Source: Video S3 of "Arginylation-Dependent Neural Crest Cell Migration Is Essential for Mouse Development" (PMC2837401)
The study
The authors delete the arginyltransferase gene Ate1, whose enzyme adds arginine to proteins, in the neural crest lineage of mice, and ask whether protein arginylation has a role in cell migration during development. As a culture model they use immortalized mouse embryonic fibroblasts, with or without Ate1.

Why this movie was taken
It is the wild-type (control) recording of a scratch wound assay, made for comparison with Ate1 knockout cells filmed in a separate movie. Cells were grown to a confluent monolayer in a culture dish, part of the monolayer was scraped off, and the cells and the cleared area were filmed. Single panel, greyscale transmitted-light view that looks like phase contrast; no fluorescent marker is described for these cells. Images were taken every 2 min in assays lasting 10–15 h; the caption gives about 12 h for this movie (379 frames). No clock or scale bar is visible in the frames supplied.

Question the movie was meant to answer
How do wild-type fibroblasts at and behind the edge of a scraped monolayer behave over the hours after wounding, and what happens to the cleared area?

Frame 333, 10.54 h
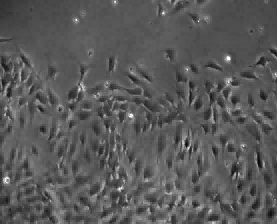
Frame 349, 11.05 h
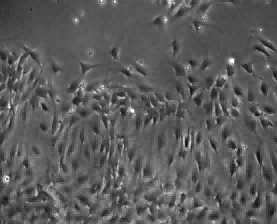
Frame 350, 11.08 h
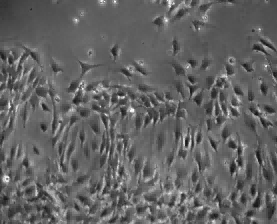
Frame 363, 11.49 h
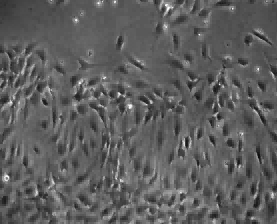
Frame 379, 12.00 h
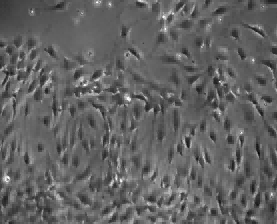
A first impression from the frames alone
A body refractile for about 11 h loses its brightness after migrating cells reach it and does not regain it. Seen: the body is bright and nearly fixed until cells arrive, then shifts slightly between about 10.3 and 10.95 h. It is still bright at 11.05 h, ring-like at 11.08 h, and no comparably bright body is evident there at 11.30, 11.49, 11.65 or 12.00 h. Note 18 allowed that image refresh alone could explain the change. The lasting absence argues against a purely momentary coding effect, although the refresh makes the exact moment unreliable. Inference: the body may have been ruptured by cell forces, engulfed, flattened, or dislodged. Fibroblasts are known from other work to be able to take up apoptotic cells, but uptake is not shown here.

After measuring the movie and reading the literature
A bright dead-looking cell turns dull, like its neighbours
A shining round body in the wound turns suddenly into a dull ring as a cell touches it, but at least ten others in the same movie go dull with no cell near, so contact is not needed, though it may sometimes hasten the change.

When a monolayer is scraped, loose rounded cells settle on the cleared dish. In this movie the largest such body shines for 11 h and goes dull as migrating fibroblasts reach it. Had cells burst it, eaten it or dislodged it? No dye marks death, membrane failure or uptake, so the mechanism cannot be tested here.

The dimming is real. The smoothed peak is about 230-240 through frame 349 and 138 at frame 350, without recovery by frame 379. It coincides with the biggest image refresh, but cells do not jump across that step and another bright body keeps its brightness. Compression may have shifted the time by about a frame.

The body does not vanish. It becomes a ring with a dark centre of similar size. In the video the ring later blurs into nearby cells, but the authors' sharper last frame, Figure 5A, shows a crisp ring at the site. That excludes floating away and makes engulfment unlikely.

Contact is not needed for this change. Of 23 usable tracks, 22 show a lasting drop, 17 of them with no cell within 12 pixels; two of those moved off and one merely faded. At least ten dim in place 38-150 pixels from any cell, seven of them abruptly, and end as rings or dull spots. Video S4 has one such case among four clear bodies; Video S5 was inconclusive.

Some evidence goes the other way. The target dimmed within about two frames of a second cell's arrival. Two other bodies also stayed bright until cells reached them, then dimmed. The loss rate near cells was nominally higher, 0.40 against 0.16 per hour, but p = 0.08 and near-cell tracks are poor. Against contact as the trigger, a first cell nudged the target at frames 318-328 without dimming it, and one body carried among cells stayed bright to the end. So 3 of 4 clean contact cases dim, picked by eye: suggestive, not a test.

The best reading is late breakdown of detached, probably dead, cells, perhaps hastened by contact. Permeabilisation of uncleared apoptotic cells (PMC8720079) and dimming of rupturing dead cells (PMC6980413) are known; corpse uptake after a scratch is known in astrocytes (PMC3312890) but not shown here. The source paper's passages and assay figures do not discuss these bodies. Interest is low.

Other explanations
1. Contact hastens or triggers rupture (about 27%). For: the target's timing; (125,86) dims between about frames 205 and 256 and (13,198) between about 290 and 304, both as cells arrive. Thus 3 of 4 clean cases of a still-bright body being reached by cells dim soon after. Against: the fourth, (152,130), was carried through 176 near-cell frames and was still bright at frame 379; the target's own first contact did nothing for about 20-30 frames; many bodies dim with no contact. Cases were picked by eye after seeing the movie, so 3 of 4 is not a test.
2. Engulfment (about 3%). Against: a one-frame step, ring of similar size, still ring-shaped in the last published frame. Later uptake cannot be excluded at this resolution.
3. Detachment (about 1%). Against: the ring remains in place.
4. Compression or focus artefact (about 1%). The refresh sharpens the step, but another bright body keeps its brightness across it and Fig 5A confirms the end state.

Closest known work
Nearest: PMC8720079 (opened): apoptotic L929 cells become permeable (secondary necrosis) when not cleared; the same kind of event, but induced and measured with dyes. PMC6980413 (opened): dead Jurkat cells rupture to dim, diffuse objects by water influx; similar bright-to-dim end form, but driven by trypan blue. PMC3312890 (opened): astrocytes gather and engulf whole corpses after a scratch; same setting, but uptake was shown by confocal and electron microscopy. PMC5712531 (opened): review; fibroblasts and other non-professional phagocytes can clear corpses, often taking hours. Left as new: only the unproven idea that contact by a migrating fibroblast hastens the final step; I did not find it in the searches made.

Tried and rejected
Splice or time jump at frame 350: rejected. Repeated or stale frames: no identical frames, target pixels updating. Floating away: rejected by the ring in place. Contact raising loss rate: 5 losses in 395 near frames against 17 in 3,281 far frames, p = 0.08, inconclusive. By-eye review shows that several of those calls are poor: (100,110) began to dim near frame 175-190 before cells came, (184,227) is lost among cells, and the (159,125) track later jumps to its bright neighbour. Swelling before rupture: bright area 28 to 37 px at frames 340-348, but also 37 px during the first harmless contact, so probably a merged halo. Video S5 tracking: inconclusive. Tracks (44,156) and (139,102) were dropped as invalid.

